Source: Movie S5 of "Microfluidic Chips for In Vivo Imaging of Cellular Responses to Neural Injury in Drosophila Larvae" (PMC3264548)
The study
The authors build microfluidic chips that hold living, unanaesthetised third-instar Drosophila larvae still under a microscope, injure neurons, and film what happens inside the cells over different time scales.

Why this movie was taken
It is part of a set comparing axonal transport in uninjured axons and on either side of a nerve-crush injury. This one shows the proximal stump (the part still joined to the cell body) 3 hours after the crush. RRa(eve)-Gal4 drives ANF-GFP in aCC and RP2 motoneurons; ANF-GFP labels dense core vesicles, shown here in white. Single panel, spinning disk confocal, 63× oil objective. The printed arrow marks anterograde (away from the cell body) as rightward. The printed clock runs from 0.12 to 30.12 s. The caption says 300 ms per frame, but the methods say about 5 frames per second, which fits the clock better. Scale bar 10 µm. The paper does not name the large bright branched structure at the right.

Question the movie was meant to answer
How do labelled vesicles behave in the proximal stump 3 hours after injury, compared with an uninjured axon?

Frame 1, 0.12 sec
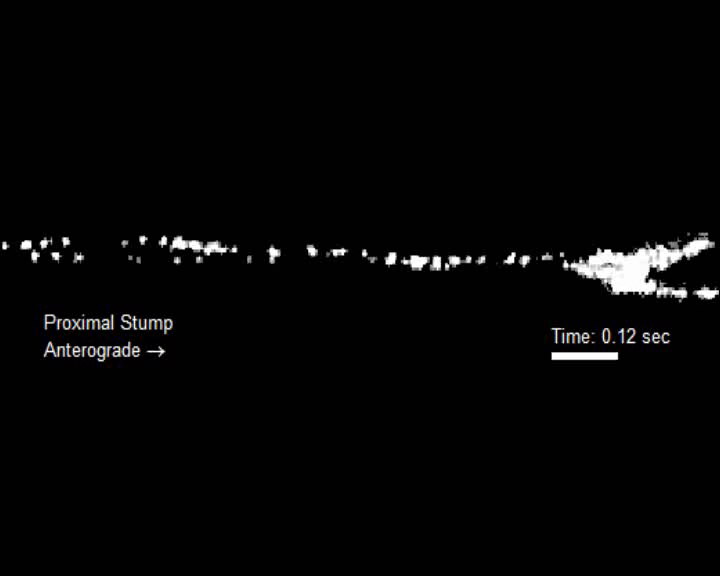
These aCC and RP2 motoneurons supply their axons from cell bodies in the ventral nerve cord, which lies back along the axon, opposite to the anterograde arrow. ANF-GFP is a neuropeptide cargo packed into dense core vesicles at the Golgi. From other work, fast kinesin-3 (Unc-104) and slower kinesin-1 carry such vesicles outward along microtubules whose plus ends point away from the cell body, and dynein brings them back (PMC12772503). In an intact axon, the outward stream feeds the neuromuscular terminals. The crush three hours ago cut off that destination while leaving the supply connected, so the movie asks whether vesicles still travel, in which direction, and where they end up.

The stump still holds many vesicles, seen as separate puncta and short clusters along the shaft. Toward the cell body they lie in two roughly parallel files, probably the neighbouring aCC and RP2 axons. Distally, ANF-GFP fills a tapered neck that widens into a broad mass with two arms further outward. Probably this is the swollen stump end, where arriving vesicles pile up, and the arms could be sprouts or remnants of crushed axon; an existing branch point is also possible. The signal there is saturated, so individual vesicles cannot be resolved, and one frame cannot show which puncta are moving.

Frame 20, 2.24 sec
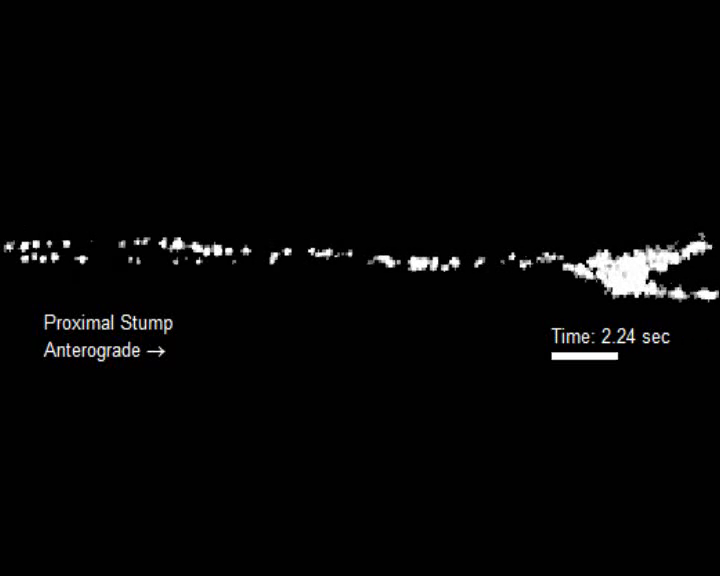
Vesicle transport has not stopped in the stump: within these two seconds single ANF-GFP vesicles already run in both directions. Beyond the two files, one punctum travels about 2.5 µm outward at just over 1 µm/s, and another leaves a small hook-shaped group ahead of it and covers about 1.5 µm. Just before the distal mass, a third runs about 2 µm outward and stops at a parked punctum. Nearest the cell body the traffic is partly inward: in the lower file, puncta leave two bright spots and move 1–2 µm back, and one in the upper file does the same. Smooth runs at about 1–2 µm/s fit motors moving cargo along microtubules, probably kinesins outward and dynein inward. Much of the change in spacing within the files is therefore travel, not vesicles jiggling in place.

The larger clusters, including the dense one midway to the distal mass, stay roughly in place. Their vesicles are probably paused, tethered or balanced between kinesin and dynein; stationary dense core vesicles also occur in uninjured axons, so this is not yet an injury effect.

The distal mass and its arms keep their overall form. Their edges vary at the level of flicker, and saturation would hide small arrivals, so neither accumulation nor sprouting is shown.

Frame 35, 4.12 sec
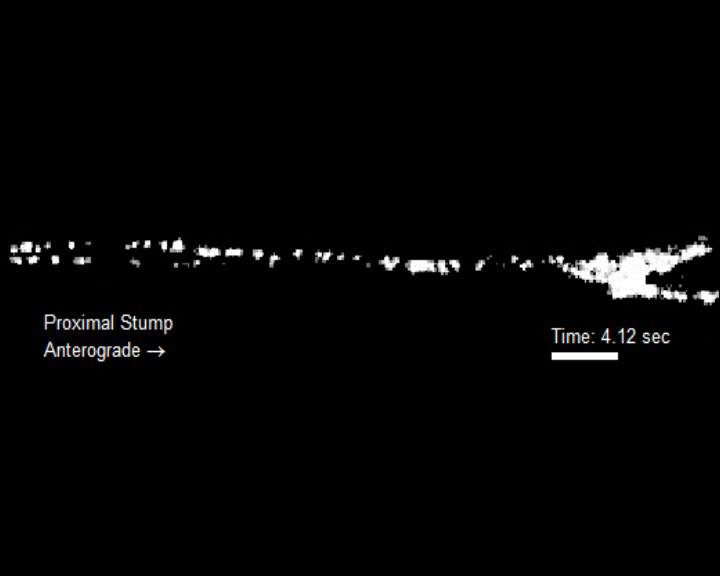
Net motion continues in both directions along the stump, so both motor systems probably still work three hours after the crush, but the two directions prevail in different places. Just beyond the two files, one ANF-GFP punctum stays nearly put at first, then moves about 1.5 µm outward over roughly the last second, leaving its stationary neighbours behind. Ahead of it, the punctum that left the hook-shaped group covers a further 1.5 µm outward, and behind it a large cluster begins to release a group in the same direction. In the lower file, by contrast, the two inward travellers keep moving back, each covering nearly 2 µm at about 1 µm/s. Speeds of 1–2 µm/s fit fast axonal transport, probably kinesins outward and dynein inward. If the files are separate axons, their balance of traffic may differ.

Just before the dense midway cluster, a smeared group draws into a compact bright spot, so moving vesicles probably catch up with paused ones there. The dense cluster itself stays parked.

In the distal mass, a faint central gap fills and the base of the lower arm thins. Vesicles may be shuffling inside it, but slight drift and saturation could do the same, so net accumulation is still not shown.

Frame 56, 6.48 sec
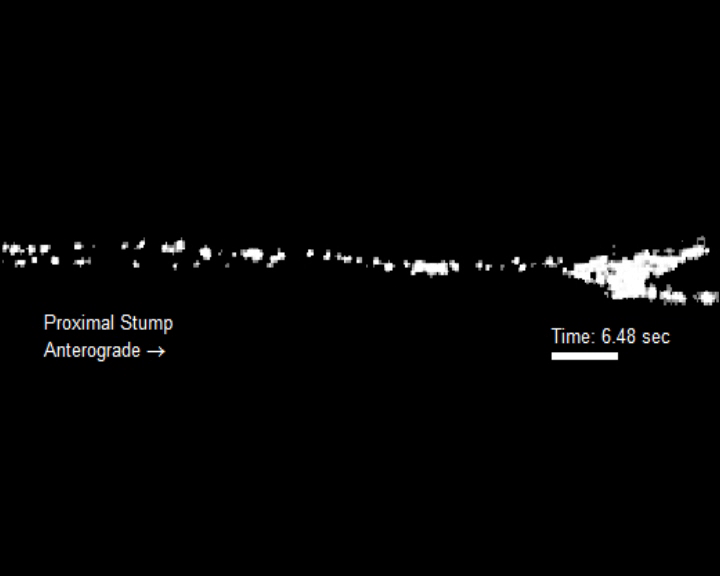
Outward transport now dominates the stretch just beyond the two files. A cluster there sheds an ANF-GFP punctum, which travels about 2.5–3 µm outward. Ahead of it, a larger group advances a similar distance at roughly 1 µm/s, and the punctum appears to catch up with its trailing edge. In the first second another punctum runs 1.5–2 µm outward and joins a hook-shaped group, which then stretches distally. Probably several vesicles run together on the same microtubules under kinesin, catching slower or paused ones, so groups form and break up. The stump is not simply drifting, since neighbours on both sides hold their places.

Inward traffic persists at both ends of the field. In the lower file, puncta keep moving 1–1.5 µm back toward the cell body. In the last second, a punctum leaves the edge of the distal mass and moves about 1.5 µm back, probably under dynein, so vesicles that reach the stump end are not all held there.

The parked dense cluster still does not move. Just before it, the bright spot noted earlier loosens into dimmer puncta, so that gathering was temporary. The distal mass shows no clear growth.

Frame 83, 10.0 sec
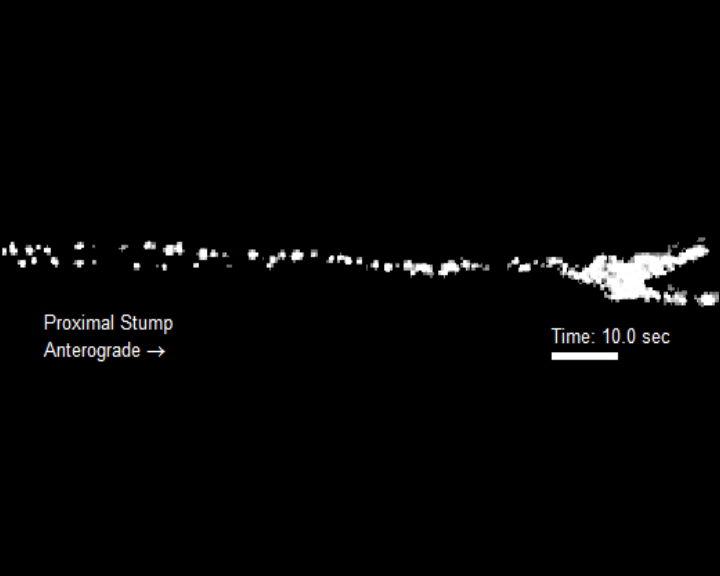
Outward transport continues, and one group of ANF-GFP vesicles makes a long clear run. The bright group just before the hook-shaped one splits early in the interval. Its rear part stays parked, while the front part travels about 6 µm outward at about 2 µm/s. It merges optically with the hook and emerges beyond it, leaving the hook's foot in place. Parked vesicles therefore do not block the axon here: the travellers probably pass on other microtubules, or kinesin carries them around the obstacle. Exchange of vesicles during the overlap cannot be excluded.

At the distal end the clear traffic is inward. The punctum that left the edge of the mass runs a further 3.5 µm back at about 1.3 µm/s and reaches parked puncta. Behind it, a small bulge moves back along the neck of the mass, merges with puncta parked at its tip for about a second, and a punctum then departs inward from there. Dynein is probably returning cargo from near the stump end, although the merger leaves the identity of this second traveller uncertain.

The dense midway cluster is less fixed than it looked: by the end it breaks into separate puncta, with a dim chain on its outward side. The mass shows no clear gain.

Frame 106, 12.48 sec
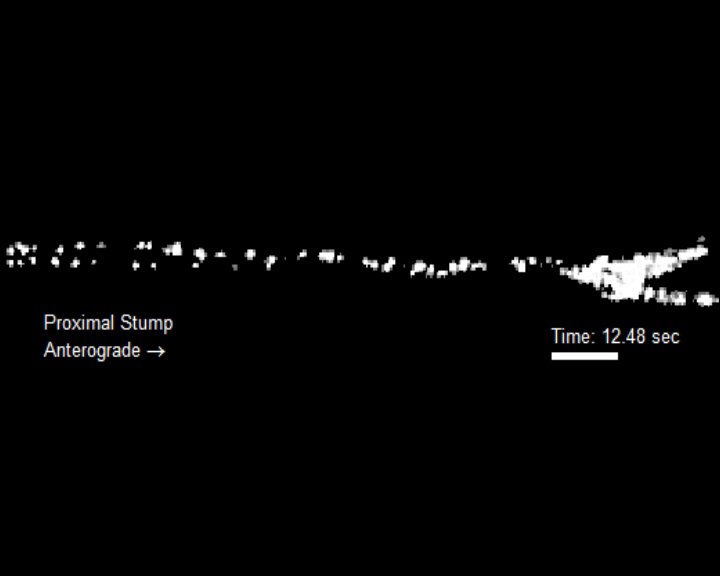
Outward transport carries on in the stump, but its speed changes as vesicles meet others. The bright ANF-GFP group that passed the hook absorbs a dim punctum ahead, at least optically, and runs about 3.5 µm outward at over 2 µm/s in the first 1.5 seconds. It then slows sharply as it reaches a parked punctum and ends overlapping it. The parked vesicle or its surroundings may be holding the cargo up, although a chance motor pause would look the same. A smaller punctum follows at a steady 1.3 µm/s and covers 3–4 µm, so the slowdown is not an arrest of the whole axon. Just ahead, the front of a small group breaks away outward while its rear stays parked.

Inward runs are just as smooth. The second punctum to leave the tip of the distal mass travels about 3.5 µm back at 1.2 µm/s and joins puncta parked further in. Another leaves the near side of the dense midway cluster and moves about 2 µm back at a similar speed. Both are probably carried by dynein. Nearest the cell body, puncta in the upper file move outward and one in the lower file drifts back about 1 µm.

The saturated mass itself shows no net gain.

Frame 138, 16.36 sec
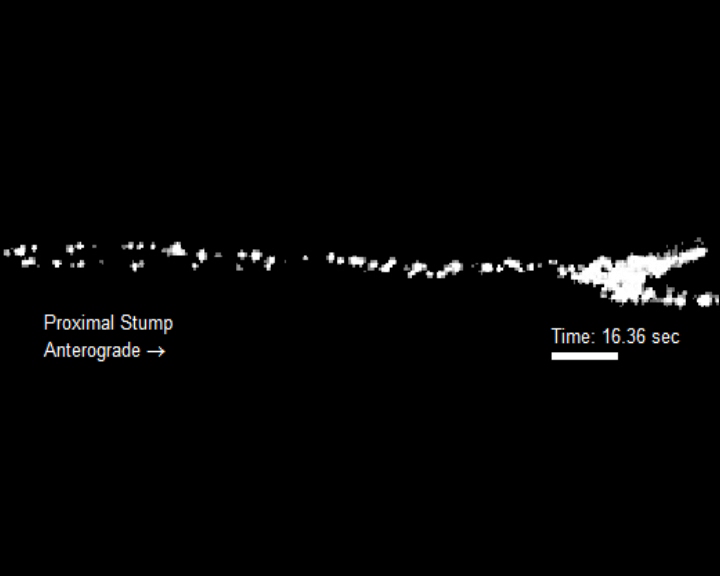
Stalled vesicles resume outward transport in two places, so their pauses here are temporary. The group that slowed against the parked punctum stays there for about two seconds while the smaller follower closes in at about 1.3 µm/s and merges with it optically. The group stretches outward, and its front advances about 2–2.5 µm, reaching the cluster ahead as a chain of separate puncta and leaving some signal behind. The restart accompanies the follower's arrival, but one example cannot show that it caused the release.

As the two merge, a dim ANF-GFP punctum separates on the cell-body side and runs nearly 3 µm back at about 2 µm/s. Closer to the two files, another dim punctum splits from an outward-moving one and heads back about 1 µm. Dynein is probably moving this cargo; vesicles may be released both ways from the same place, or an inward traveller may simply have been hidden in the group.

The dense midway cluster loses vesicles from its outward end. A punctum crosses the gap, covering 2–3 µm at about 1.4 µm/s, and meets the group nearer the distal mass; others follow over a shorter distance. Some parked vesicles therefore probably move again, while the cluster's inner part stays put. None is seen entering the mass in this interval.

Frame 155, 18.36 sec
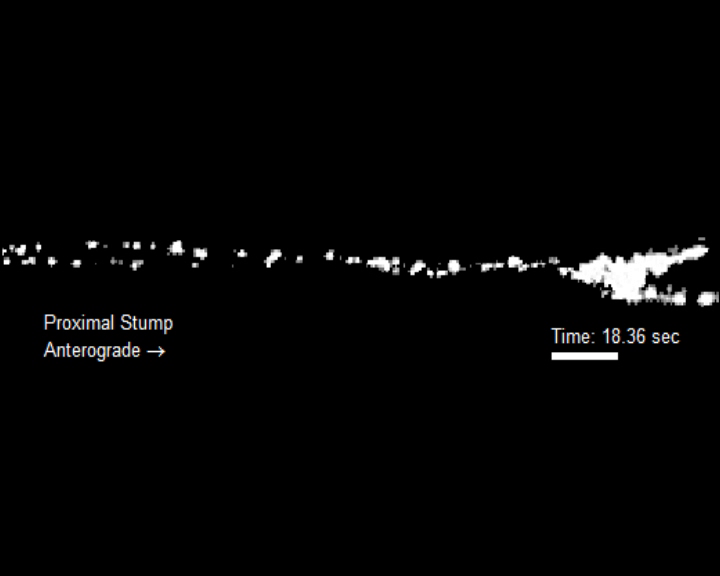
Outward transport continues in short runs that often end at parked vesicles, while inward traffic persists beside it. Beyond the two files, an ANF-GFP punctum runs about 2 µm outward in the first second, joins a stationary one and stays with it; the pair then stretches slightly outward. The chain that restarted earlier closes up as its rear puncta catch its front, forming a brighter cluster just before the dense midway cluster. Kinesins probably deliver vesicles to places where others are tethered or their motors have paused, though optical overlap would also look like joining.

The dim punctum that split off inward beyond the files moves about 2 µm back at over 1 µm/s and joins the cluster where the files end. The other inward traveller, beyond the hook, slows to well under 1 µm/s. In the lower file a punctum runs 2–3 µm back at about 2 µm/s. Dynein is probably active in all three places. In the upper file, a punctum meets a parked one and an outward traveller emerges beyond it, about 3.5 µm in all at nearly 2 µm/s, so supply from the cell body persists.

Near the distal mass, scattered puncta gather into one bright spot. A small gap inside the mass's entrance fills late, consistent with local entry or reshuffling, but no punctum can be followed in.

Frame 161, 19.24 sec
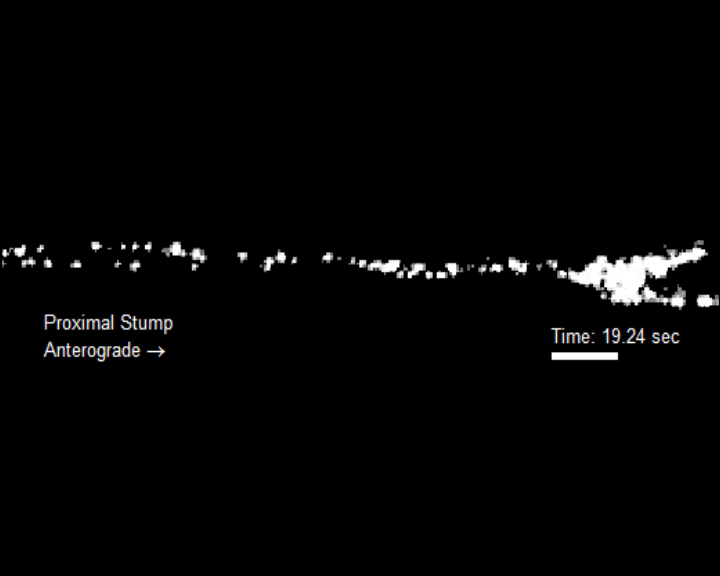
Vesicles keep making short runs in both directions, and where two kinds of traffic meet they converge. The clock steps evenly only if its decimals are sixtieths, so this interval is about 0.8 s. Beyond the two files, the outward part of the recently joined pair advances about 1 µm and leaves its foot parked. A dim ANF-GFP punctum ahead of it comes back almost as far, at roughly 1 µm/s. Kinesin-3 and dynein are probably both working within this short stretch.

The cluster just before the dense midway cluster stretches outward as its bright front moves about 1 µm and dim puncta follow behind. That bunch is therefore loosening, as earlier ones did.

At the distal mass, the gap in the entrance reopens and a notch forms below it. This weakens the earlier hint of local entry: vesicles may be shuffling there, but small focus changes at the saturated edge would look similar, and lasting delivery remains unproven.

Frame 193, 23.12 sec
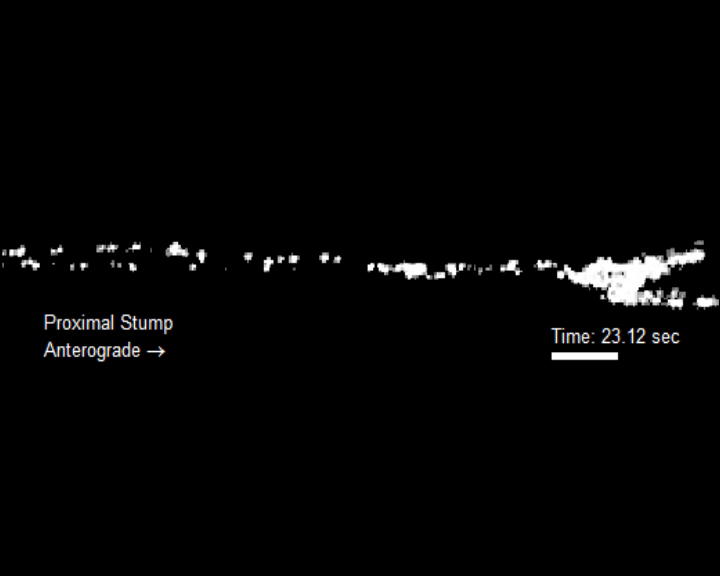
Outward transport now carries vesicles up to the distal mass. One ANF-GFP punctum leaves the group before it, runs about 5 µm outward at 1.5–2 µm/s and merges with the tip of the mass's neck. A larger part of the group follows over the last two seconds, opening a gap behind it. Kinesins are probably bringing cargo to the stump end; overlap with puncta already parked at the tip prevents following that first punctum further in, and the saturated mass shows no clear gain.

Upstream, outward runs still end in bunching. The bright front of the cluster before the dense midway cluster runs about 1.5 µm at slightly over 1 µm/s and merges optically with the inner part of the dense cluster in the first 1.2 seconds; a smaller group joins later, while the rearmost puncta stay parked. The dense cluster is thus probably refilled from behind as it sheds vesicles ahead, though parallel tracks would look similar.

Just behind them, a dim punctum waits, then moves about 2 µm back in the last 1.5 seconds at over 1 µm/s, probably under dynein. In the upper file several puncta advance 2–3 µm outward, while near the end of the files one moves about 2.5 µm back.

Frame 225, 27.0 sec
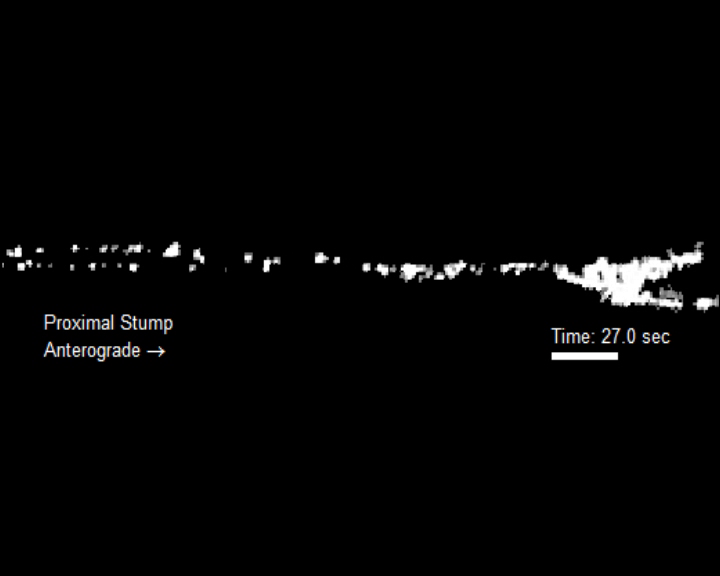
Vesicles now pass from the shaft into the neck of the distal mass. The group that followed the first arrival advances about 3.5 µm at just over 1 µm/s, meets the tip of the neck and continues along it as a bulge. This is the clearest delivery so far, probably driven by kinesins, although overlap with puncta parked at the tip leaves exchange possible. Another ANF-GFP punctum runs the other way, about 3 µm back from near the tip at nearly 2 µm/s, probably under dynein. Cargo is therefore exchanged in both directions at the stump end, and the saturated mass cannot show the net balance.

Parked cargo also leaves the inner part of the dense midway cluster. Vesicles at its outward edge break away, spread about 2.5 µm at roughly 1.4 µm/s, and join the group ahead. The part left behind stays put, so probably only some vesicles regain active motors while others remain tethered or paused. Arriving vesicles passing through would look the same.

Upstream, a punctum runs about 4.5 µm outward at about 1.6 µm/s, reaches a parked punctum and stays there, so bunching and release continue together. In the upper file, another advances about 3 µm at about 1 µm/s.

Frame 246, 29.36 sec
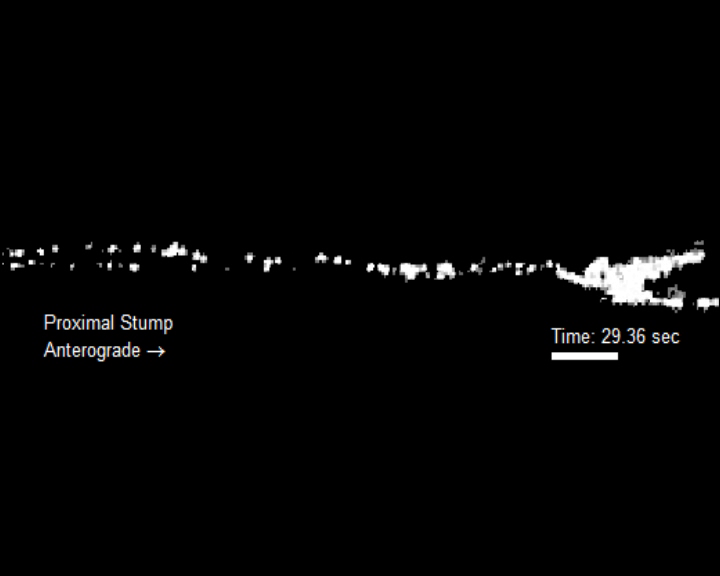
Delivery and return continue together at the stump end. The bulge in the neck of the distal mass moves about 2 µm further outward at about 1.5 µm/s and blends into the body of the mass. Behind it, another ANF-GFP punctum runs about 3 µm outward and nears the neck's tip. Meanwhile, rear puncta of the chain before the mass move about 2 µm back toward the cell body at just over 1 µm/s, and the group opens into separate puncta. Kinesins probably deliver some cargo while dynein returns other cargo from the same stretch. Saturation still hides whether the mass gains or loses.

Outward release continues upstream. Ahead of the bright parked spot where the last runner stopped, a small punctum moves about 1.5 µm outward, under 1 µm/s, and another emerges behind it while the spot stays put. Individual vesicles therefore probably restart rather than whole bunches. In the upper file, puncta keep advancing and the hindmost vesicles reach the bright group at its end, which spreads slightly. A punctum in the lower file also runs outward, so that file is not purely inward.

The dense midway cluster draws into two compact parts. Gaps inside the mass refill, which could be reshuffling or focus change.

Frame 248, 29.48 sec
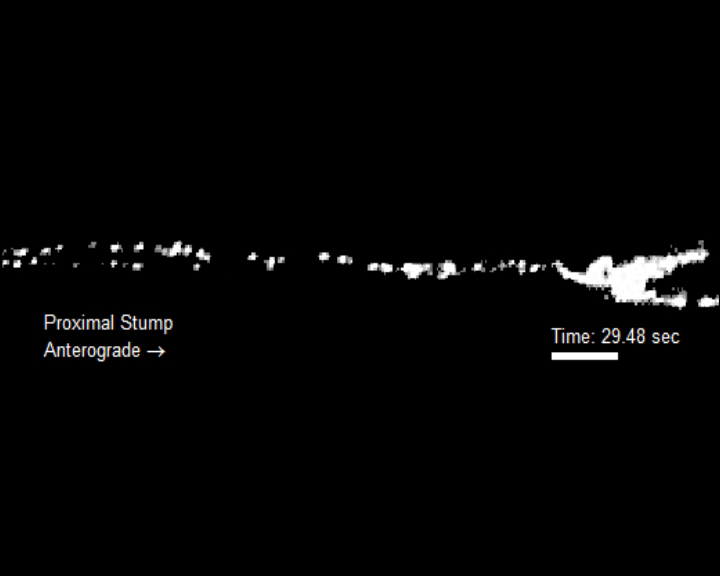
The transport pattern in the stump does not measurably change over this interval, which is a single exposure step: about 0.2 s if the clock's decimals are sixtieths. The files, midway cluster and distal mass all shift together by about 0.45 µm along the axon, so the larva itself moved slightly. A vesicle on kinesin or dynein at 1–2 µm/s would cover only 0.2–0.4 µm, no more than this shared shift, so no individual displacement here should be read as transport. Relative to one another, the two-part midway cluster and the bright ANF-GFP spot upstream of it hold their places. Just ahead of that spot, the two small puncta now look like one, so the rear one may be catching up, but a single frame cannot separate this from optical overlap. Some faint puncta drop out, more likely by fading below detection than by travelling.

Within the mass, faint gaps fill and shift. Changes this fast during body movement favour flicker or focus change there over vesicle entry or exit; they do not bear on the slower bulge followed along the neck earlier.

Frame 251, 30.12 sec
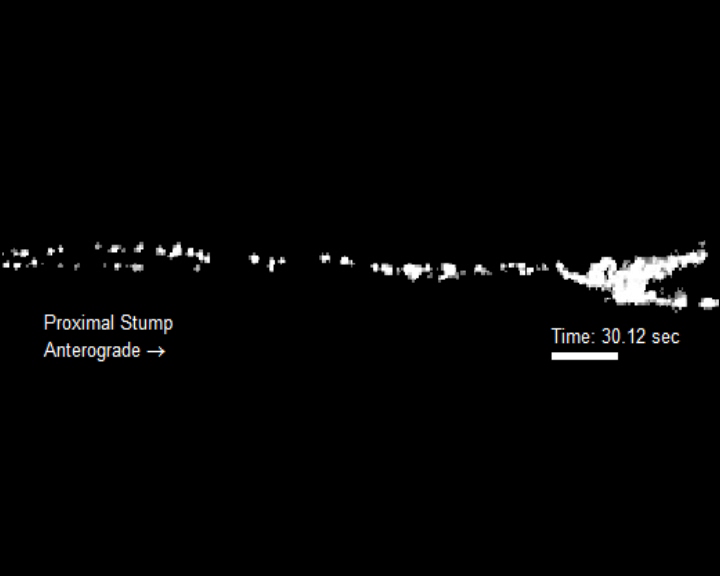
Vesicles keep moving both ways to the end of the recording. Over these 0.4 s, two ANF-GFP puncta in the upper file each step outward by just under 1 µm, about 2 µm/s, probably under kinesins, and one closes on a punctum ahead that hardly moves. Both continue outward runs already under way, and little of the step is body movement, which is now only 0.1–0.2 µm. Just before the distal mass, a punctum moves back about 0.7 µm and joins its neighbour, probably under dynein, which modestly supports the earlier return transport there. Two exposures give only rough speeds. The two-part midway cluster stays parked.

Dark gaps widen inside the mass while its outline and arms hold, again more like flicker or focus change than loss of cargo.

Three hours after the crush, then, this stump still supports two-way transport, with repeated bunching and release. Vesicles reach the neck of the mass and others return from it, but saturation hides the net balance. Whether the pausing is an injury effect needs a matched uninjured axon.

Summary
Motoneuron cell bodies pack ANF-GFP into dense core vesicles and send them down the axon. From other work, kinesin-3 and kinesin-1 carry these vesicles outward along microtubules and dynein returns them (PMC12772503). Three hours after the crush this traffic still runs both ways, at about 1–2 µm/s on the printed clock, from the first two seconds. Beyond the two files outward runs dominate, and one group travels about 6 µm past parked vesicles (6.48–10.0 s). Runs often end at parked cargo, and bunches loosen again: a stalled group restarts by 16.36 s, and the dense midway cluster sheds vesicles outward (12.48–16.36 s), gains some from behind (19.24–23.12 s) and sheds more by 27.0 s. Near the distal mass, perhaps the swollen stump end, traffic alternates. Two vesicles or groups run back from its edge and neck (about 6–13 s); later, outward movers reach the neck, and one bulge is followed along it into the mass (19.24–29.36 s), while others turn back. The mass keeps its outline, and saturation hides any net gain.

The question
The movie answers this partly. In the proximal stump, ANF-GFP vesicles remain mobile in both directions three hours after the crush. Outward runs are more frequent along the shaft, but inward runs are present throughout, reach about 5 µm and are as smooth. Many vesicles sit parked, and movers repeatedly join and leave them. This argues against a general transport arrest. The companion before-injury movie also mixes parked vesicles with runs both ways, so two-way traffic and pausing are not in themselves injury effects; inward runs are at least as prominent there. In the companion distal stump, vesicles hardly move. Field, magnification and display differ between these movies, so whether flux, speed or pausing changed in the proximal stump stays open, as does net accumulation in the mass.

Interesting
First, parked sites exchange vesicles rather than block the axon: one group passes them (6.48–10.0 s), and the dense cluster both gains and loses cargo. They may be reversible capture sites, perhaps at microtubule ends. I am moderately sure of turnover, but not of its cause. In intact fly axons, losing dynein or kinesin-1 raises the share of static vesicles (PMC12772503), so motor balance is another candidate. Photobleaching one cluster while imaging labelled microtubules would help separate these.

Second, a stalled group restarted outward as a follower caught up, and a dim vesicle left the same place inward (12.48–16.36 s). Arriving cargo might bring active motors or jostle a tether, or the inward vesicle may simply have been passing. Confidence is low, from one example. Sparse photoactivation and many tracked encounters, compared with solitary pauses, would show whether restarts follow arrivals more often than chance.

Third, vesicles come back from the neck of the mass as well as entering it. Dynein may recycle cargo from near the stump end, as dense core vesicles circulate in intact axons, or local microtubule polarity may be mixed. I am fairly sure of the inward runs, less of how deep they start. EB1-GFP comets would report polarity, lower exposure would show entry and exit, and dynein knockdown should reduce the returns. The files also differ: the upper carries mostly outward movement and the lower mostly inward, which separate labelling of aCC and RP2 could explain.

